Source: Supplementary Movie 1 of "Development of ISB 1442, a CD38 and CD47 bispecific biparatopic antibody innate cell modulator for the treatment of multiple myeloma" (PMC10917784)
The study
The authors engineer an antibody, ISB 1442, that binds two sites on CD38, a surface protein of myeloma cells, and also binds CD47, a "don't eat me" signal that acts on macrophages. They test how human immune cells deal with tumor cells in its presence.

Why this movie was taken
It is the control antibody condition of a live phagocytosis assay; a companion movie uses ISB 1442 at 80 nM. Human monocyte-derived macrophages (blue, CellTrace Violet) are cultured with KMS-12-BM human myeloma cells, which express low CD38 (green; probably CFSE, as the methods list CFSE or Far-Red for tumor cells). Single panel, Perkin Elmer Operetta, confocal mode, 20x water immersion lens. The methods give one image every 5 min for about 2 h (26 time points; this file has 25 frames); no clock is printed. Scale bar 20 µm.

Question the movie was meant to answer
With a control antibody present, how do the macrophages and tumor cells behave towards each other over time, and are any tumor cells taken up?

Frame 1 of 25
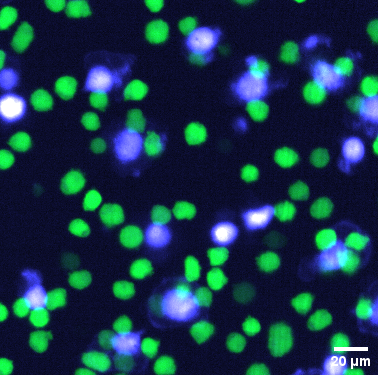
Human macrophages, loaded with CellTrace Violet, share a dish with far more numerous KMS-12-BM myeloma cells, whose label is probably CFSE. Macrophages sample neighbours with ruffles and thin lamellae. From other work, antibody on a target engages Fcγ receptors and drives actin-rich membrane around it, whereas CD47 on the target binds SIRPα on the macrophage and restrains that step. ISB 1442 is designed to supply the first signal and block the second. The control antibody should do neither, so this movie probes how much contact and uptake occurs at baseline.

The macrophages are already active and in contact with tumor cells. Most have a compact, dye-rich body about 15–20 µm across, and several spread a faint, thin veil well beyond it, while a few are rounded with little visible spreading. The myeloma cells are mostly separate, round to slightly irregular, about 12 µm wide and evenly labelled, so they look largely intact. Many macrophages touch one to three of them, and two in the lower half have tumor cells lying within the outline of their veil. Those may be engulfed, perhaps before filming began, or may just lie above or below the lamella; one frame cannot tell. Co-movement or loss of tumor-cell shape would help decide.

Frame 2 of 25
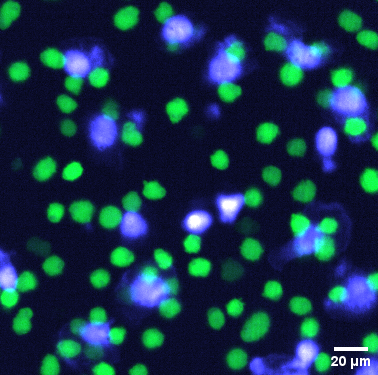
The macrophages are remodelling their edges and holding on to tumor cells, but no myeloma cell is clearly swallowed in this interval, nominally 5 min. The whole field shifts together, so only movement relative to neighbours counts as motility. At the top, a macrophage pushes a short process over a dim, tumor-labelled body about 7 µm wide that lay just off its edge. That body carries roughly a third or less of a normal cell's label, so it is probably a dying cell or fragment. The large right-hand macrophage now has a tumor cell framed by its lower lamella; that cell was previously beside it at the image edge. An upper-left macrophage gains close contact with two neighbours. Elsewhere a spread veil has gathered into a dye-rich knob beside a tumor cell, and one rounded macrophage has lengthened, keeping a small bulb at one end. Probably this is actin-driven ruffling and retraction, which samples targets without needing opsonization.

The tumor cells within the two lower veils largely keep their places around the macrophage bodies and remain bright. That fits stable adhesion or earlier uptake equally well, so contact is common here but ingestion remains unproven.

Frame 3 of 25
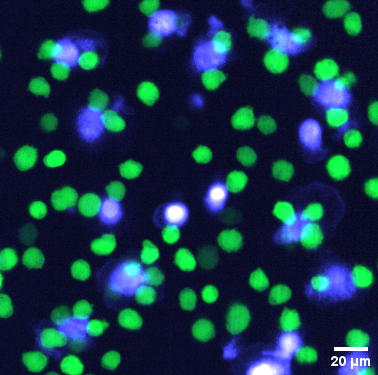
One macrophage begins to enclose a dim target while others let bright myeloma cells go. At the top, the process that reached the dim, tumor-labelled body now stands on its far side as well, so the body sits between the macrophage and a curved arm of dye, which looks like a phagocytic cup. By contrast, the lower lamella framing a myeloma cell on the large right-hand macrophage has shrunk to a small tuft, leaving that cell bright, intact and outside the body. Just below it, the bulb-tipped macrophage has swapped its bulb for a faint veil. The broad-veiled macrophage extends that veil several micrometres further and withdraws its opposite tail, yet keeps its three tumor cells, so it is probably repolarizing around stable adhesions. An upper-left macrophage also closes the gap to a neighbour.

Two bright tumor cells are weaker candidates for uptake. One at the top of the lower-central macrophage now lies further within the dye-rich body, and one on the lower-right macrophage overlaps its host more. Internalization could explain this, but so could tumor cells riding over the macrophage, because overlap in one optical slice has limited depth resolution. Both cells remain bright, with no clear breakdown.

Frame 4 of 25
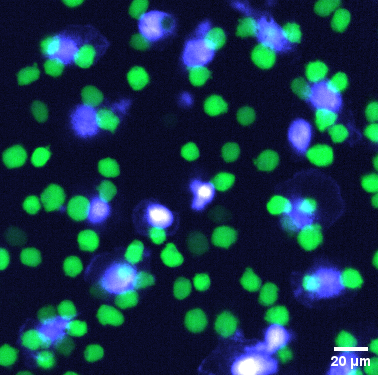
The top macrophage appears to complete an engulfment. The dim, tumor-labelled body that was outside it at frame 1 and cupped at frame 3 now lies in a rounded gap in the macrophage's dye, about 6 µm wide, with a thin margin closing the outer side. In the companion movie with ISB 1442, swallowed cells look like this: a labelled body in a sharp-rimmed space that excludes macrophage dye. The approach, cup and ring take about 15 min, so uptake into a phagosome is the best reading, and the dimness of the target suggests a cell or fragment that was already damaged.

Elsewhere the macrophages spread and repolarize while mostly keeping their contacts. The broad-veiled macrophage advances edge and body into its veil and withdraws its tail, probably by actin-driven protrusion with myosin contraction behind. Its upper tumor cell now overlaps the body, apparently because the macrophage moved across it, so that is weak evidence of uptake. The compact central macrophage extends its one-sided veil almost all the way round, framing the tumor cell below, while the large right-hand macrophage extends a thin lamella past a neighbour. An upper-left macrophage overlaps a bright tumor cell more deeply. The two bright candidates travel with their hosts, which fits firm adhesion as well as uptake.

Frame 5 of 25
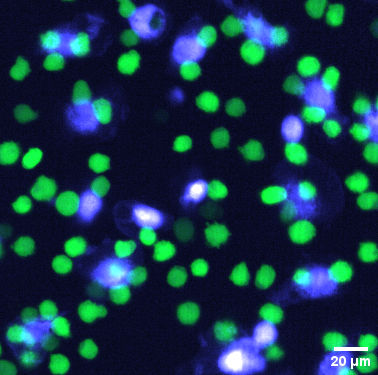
The macrophages are pulling tethered tumor cells closer. At the bottom, the large macrophage withdraws its broad veil, and a myeloma cell that its edge had been touching shifts roughly 10 µm toward it relative to a neighbour, now overlapping mottled macrophage dye. Probably adhesion plus actomyosin retraction drew it in; this is capture, not yet ingestion. Beside the oval macrophage at right, a tumor cell swings about 9 µm round to its base while staying in contact, so it is tethered at the surface.

The top macrophage's gap deepens and lengthens to about 9 by 5 µm, its outer margin becomes more distinct, and the dim tumor-labelled body, still about 8 µm across, stays inside. That supports a closed, somewhat loose phagosome rather than an open cup. In the lower-central candidate, the tumor signal becomes smaller and fainter within the body, through a focus shift or deeper burial. Upper left, one macrophage's knob unfurls into a lamella around its tumor cell, while another overlaps both neighbours more deeply.

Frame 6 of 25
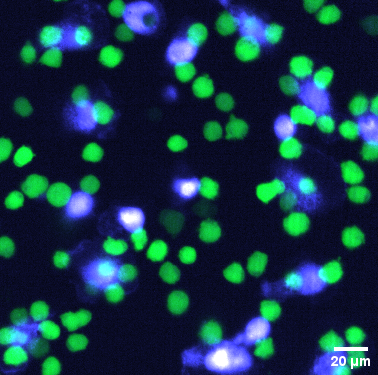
The macrophages are hauling on and reshaping adherent tumor cells without clearly finishing engulfment. The compact central macrophage moves about 5 µm into its veil and rounds up, and the tumor cell still attached behind it stretches from round to elongated. Beside the broad-veiled macrophage, another myeloma cell narrows where it meets the dye-rich body. Both shapes suggest tension across firm contacts, although tumor cells can also deform on their own; neither visibly sheds a piece.

In the lower-central candidate, the tumor signal brightens again, so its dimming at frame 5 was probably a focus change rather than breakdown. The top macrophage's gap becomes smaller and rounder, so its enlargement has not continued. An upper-left tumor cell now appears more compact and has macrophage dye on both sides, making it a stronger candidate for uptake, or it is simply overlain. Meanwhile, the large bottom macrophage pushes out a broad pseudopod away from its captured cell, so holding a target does not stop it exploring.

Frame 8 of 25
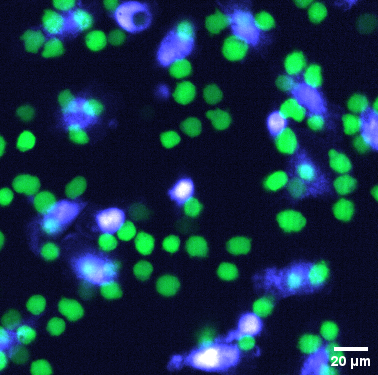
The macrophages are deepening some captures, but the strain on tumor cells is reversible. Both deformed myeloma cells become rounder over this nominal 10 min: the one narrowed beside the broad-veiled macrophage pulls back to the body's edge, and the one behind the compact central macrophage loses its elongation. Neither visibly leaves a fragment, which argues against trogocytosis (nibbling) there.

At lower right, the macrophage spreads and its mottled dye overlaps most of a tumor cell formerly at its edge, making that cell a new uptake candidate. The lower-central macrophage likewise overlaps a side neighbour as its veil recedes. Advancing cups could do this, but so could cell bodies sliding under or over their targets. An upper-left macrophage gains a third partner, which moves about 10 µm closer, mostly in the first half, probably drawn in by a lamella.

The rounded left macrophage now spreads and elongates, and a small tumor-labelled patch appears at its edge; this may be a cell entering focus, since no entry was seen.

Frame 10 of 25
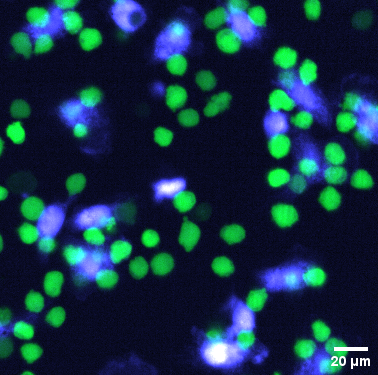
The macrophages keep capturing tumor cells, yet several apparent uptakes come undone. At lower left, one withdraws its broad veil, becoming compact, and the tumor cell overlapping its body emerges bright and whole at its edge. Its neighbour below, the former lower-central macrophage, likewise exposes much of an overlapped cell, and the lower-right macrophage uncovers most of the edge cell it had covered at frame 8. These were probably cells lying over or under macrophages, or in open cups, rather than sealed in phagosomes. In the top macrophage, by contrast, the dim body stays within its dye-free gap, though its label has fallen since frame 4, faster than that of free cells.

Capture continues: the former lower-central macrophage gains a tumor cell that moves about 10 µm toward it in the second half, so a lamella probably pulled it in. The veiled macrophage draws its lower neighbour over its body, where the signal then shrinks to a small patch. The top-centre macrophage now covers its upper tumor cell, with a veil beyond it. At the bottom, the cell captured at frame 5 is whole at frame 9, then only a blurred patch against the brightest macrophage.

A smooth tumor cell beside a compact lower-left macrophage appears replaced within one step by a smaller, ragged patch partly overlapping the macrophage's dye. Partial engulfment, trogocytosis or tumor-cell blebbing could explain this; so could a focus change.

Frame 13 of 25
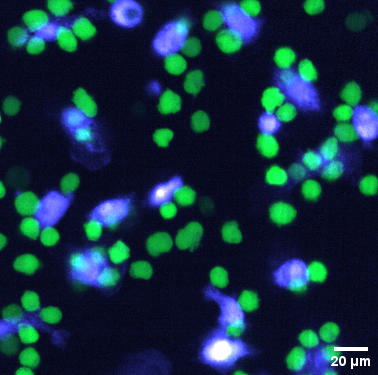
The macrophages cover more bright tumor cells, but none of the new overlaps shows the dye-free gap that marks the dim body in the top macrophage. The lower-left macrophage with several partners spreads its dye over one myeloma cell that was bright and mostly exposed. The cell dims and appears smaller, chiefly within one 5 min step, while two more signals also lie within the dye. Further up, the veiled macrophage's patch first enlarges into a nearly whole tumor cell, then becomes a smaller signal surrounded by dye. Because macrophage dye continues across these signals, cells lying over or under the macrophage, combined with focus changes, explain them at least as well as uptake. The ragged remnant becomes a compact ball, then fades beneath its macrophage's edge. At the bottom, the captured cell shrinks to a bead and is gone by frame 13; it may have been engulfed or slipped beneath, and its host's dye is too bright to tell.

Elsewhere capture remains labile. The far-right macrophage retracts its veil into a smooth oval, leaving neighbours whole and exposed, while the one beside it flattens thinly around three clustered tumor cells. The other compact central macrophage, which lies further right, gains a second partner from about 12 µm away. An unattached myeloma cell briefly becomes lobed, then smoother, so deformation does not require a macrophage.

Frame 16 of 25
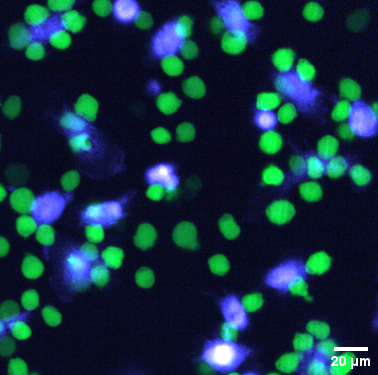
The macrophages shift tumor cells across and around their bodies, and most apparent entries still look like overlap rather than closed uptake. The multi-partner lower-left macrophage has one tumor signal move inward from its edge and shrink to a small angular patch, yet its dye stays unbroken there, so burial and a change of depth are both possible. It also spreads a new veil and leaves its other two signals more exposed, so those were probably adherent cells. In the last 5 min step, a signal at the oval macrophage's lower edge appears over its body: rapid cup closure, or sliding beneath. The right-hand compact central macrophage's first partner becomes blurred, small and ragged against its edge, while its newer partner stays round; partial engulfment, blebbing or movement out of the slice could explain this.

In the veiled macrophage, the tumor signal brightens beside a dark hole that lacks both labels and persists, perhaps a vacuole. The top macrophage rounds up and its ringed gap fades from the slice, but a faint tumor-labelled spot remains near its centre, so the swallowed body has probably shifted in depth rather than been released.

Release continues: the lower-right macrophage elongates while its overlapped tumor cell emerges with a ragged tail, suggesting tension or blebbing, and the cell wedged between the two bottom macrophages becomes more exposed.

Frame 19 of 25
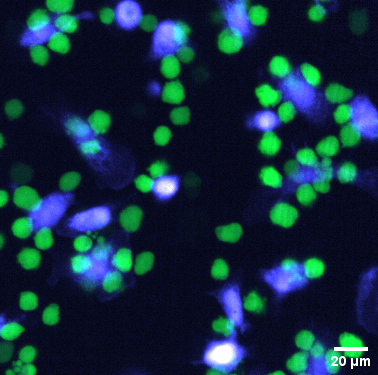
The macrophages keep pulling on tumor cells, but several overlaps come undone, so contacts with bright cells still look mostly like adhesion. The multi-partner lower-left macrophage's small patch moves to its edge and rounds into a bright, whole-looking cell. The signal over the oval macrophage disappears in one step, too fast for likely digestion; sliding or a focus change fits better. The compact central macrophage's ragged partner also appears to return, larger, as the contacts swing around its body. The veiled macrophage's signal bulges outside and then returns within its dye, keeping uptake possible but unproven.

The lower-right macrophage spreads again over its ragged partner, and that tumor cell comes apart: by frame 18 it is two round lobes with strands between, and by frame 19 irregular shreds lie across the macrophage's dye. The macrophage may be pulling pieces from a failing cell or taking up its debris, but the cell was already ragged before this, so it may simply be dying in place.

Other tumor cells also appear to bleb: beads appear below the oval macrophage, one cell in the flat macrophage's cluster becomes lobulated, and beads appear at lower left without obvious macrophage contact. Apoptosis is possible, and elsewhere macrophages clear dying cells without opsonizing antibody.

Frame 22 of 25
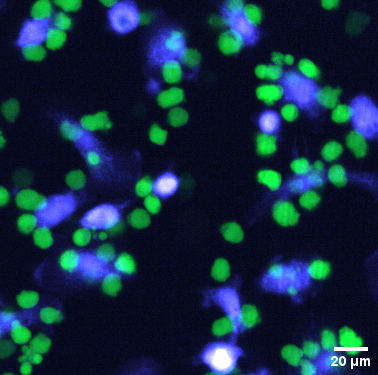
The macrophages handle damaged tumor material differently from whole cells. In the lower-right macrophage, the broken partner is now scattered as shreds and beads, mostly 1–4 µm across, lying within the dye for three frames. Uptake of fragments is plausible, although no dye-free gaps are resolved around such small pieces. In the top macrophage, a gap about 5–6 µm wide reopens and again holds a dim tumor-labelled body, so the material enclosed at frame 4 was probably retained.

Whole cells are still gathered and overlapped. The oval macrophage gains a neighbour from its right, reaching contact by frame 21; in the final 5 min step that tumor cell dims to a blurred patch at its edge, through early engulfment or a slide out of focus. The top-centre macrophage spreads a mottled veil and overlaps a compact tumor signal previously at its margin. In the veiled macrophage, the lower signal shrinks, enlarges, then shrinks again within the dye, without steady digestion. The multi-partner macrophage spreads again as its partners emerge rounder and largely whole. The compact central macrophage briefly notches, then rounds up, keeping both partners intact.

Beside the upper-right macrophage, a smooth myeloma cell turns ragged, then becomes a group of rounded lobes and beads outside the macrophage, probably blebbing and possibly apoptosis.

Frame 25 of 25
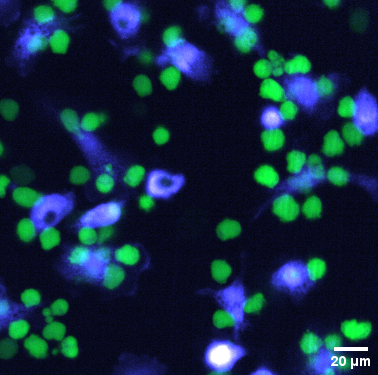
The compact central macrophage now gives the second clear sign of ingestion, again of a dim target. A faint tumor-labelled body with about one sixth of a normal cell's label had lain almost still about 15 µm from its centre. The body shifts toward the macrophage at frame 22, is gone from that place at frame 23, shows as a faint glow under the macrophage at frame 24, and fills a ringed, dye-free gap about 6 µm wide at frame 25. The left macrophage also opens a hole, but without tumor label, so that is probably a vacuole or macropinosome.

Whole cells are still covered and released. The top-centre macrophage repolarizes away from its lower neighbours as its overlapped tumor cell moves to the rim. The oval macrophage's blurred neighbour comes back into view, while another overlaps its opposite end. The veiled macrophage's lower signal gives way to a round cell at its margin plus a small patch within its dye; emergence leaving a fragment is possible, but so is a new arrival. The upper-left macrophage spreads as a lower partner shifts stepwise into its dye. In the lower-right one, most shreds disappear, leaving two small faint spots.

Another lower-left myeloma cell breaks into beads at frame 23; these and the beads beside the upper-right macrophage stay uncleared. With control antibody, contact is abundant and uptake rare, favouring dim, probably damaged bodies. This fits absent opsonization and intact CD47 restraint, although this movie alone cannot show that cause.

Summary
Human macrophages search for targets by extending and withdrawing thin lamellae, adhering to neighbours and pulling on them. With antibody-coated targets, other work shows that Fcγ receptors can drive cup closure, opposed by CD47–SIRPα signalling (PMC5379948). Here the macrophages captured bright, whole myeloma cells throughout but usually let them go, while two macrophages appear to have engulfed dim, probably damaged tumor bodies.

Times assume 5 min per frame. At 0–15 min, the top macrophage reached a dim tumor-labelled body, cupped it and enclosed it in a dye-free gap. Others ruffled, repolarized and already held several cells each. At 20–35 min, they drew tethered cells up to about 10 µm closer, and two cells stretched and then rounded again. At 45–75 min, bright cells dimmed or shrank within macrophage dye, while others came back into view whole. From 80 to 105 min, the lower-right macrophage's ragged partner broke into shreds, several of them within its dye, and other tumor cells beaded. At 105–120 min, the compact central macrophage took in a second dim body.

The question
The movie answers much of it. Macrophages readily contact, tether and move tumor cells, but often release them intact (frames 3, 10, 19 and 25). Uptake is rare. In the companion ISB 1442 movie, swallowed cells lie in sharp-rimmed gaps in macrophage dye, in several macrophages at once. Here only two macrophages show that sign with tumor label inside: the top one from frame 4 and the compact central one at frame 25. Bright cells overlapping macrophages lack it, so most were probably over or under them. A few candidates stay open, including the lower-right shreds and a captured cell that vanished beside the brightest bottom macrophage by frame 13. Low uptake fits missing opsonization and intact CD47 restraint, and other work found no loss of malignant B cells to macrophages over 6 h without antibody (PMC5617392). One field of each condition cannot measure the size of the ISB 1442 effect.

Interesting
1. Macrophages engulf dim bodies but release bright whole cells. The dim bodies carry roughly one sixth to one third of the normal tumor label, so they may be dying cells or debris cleared without opsonizing antibody. Confidence: moderate to high for the two engulfments, low for the state of the targets. Test with annexin V, a viability dye, a pH-sensitive tumor dye and z-stacks.

2. Adhesion and traction seem separable from cup closure. Bright cells are hauled up to about 10 µm, stretched and let go. Confidence: high for reversible capture, low for mechanism. Test with integrin, myosin or CD47 blockade.

3. Tumor-cell beads beside the upper-right macrophage and at lower left stay uncleared, while shreds collect within the lower-right macrophage's dye. In other work, SIRPα no longer recognizes CD47 on apoptotic blebs (PMC9947010), so lasting beads may reflect early death, too little eat-me signal or a macrophage that is not responding. Confidence: moderate for blebbing, low for apoptosis. Test with a caspase reporter, longer filming and tumor cells cultured alone.

4. The body enclosed by the top macrophage loses about 40% of its label by frame 8, then changes little, and its gap fades and returns with label inside. It was probably retained, without visible complete digestion. Confidence: high for the returning labelled gap, moderate for retention. Test with LAMP1 and a pH-sensitive dye in z-stacks.

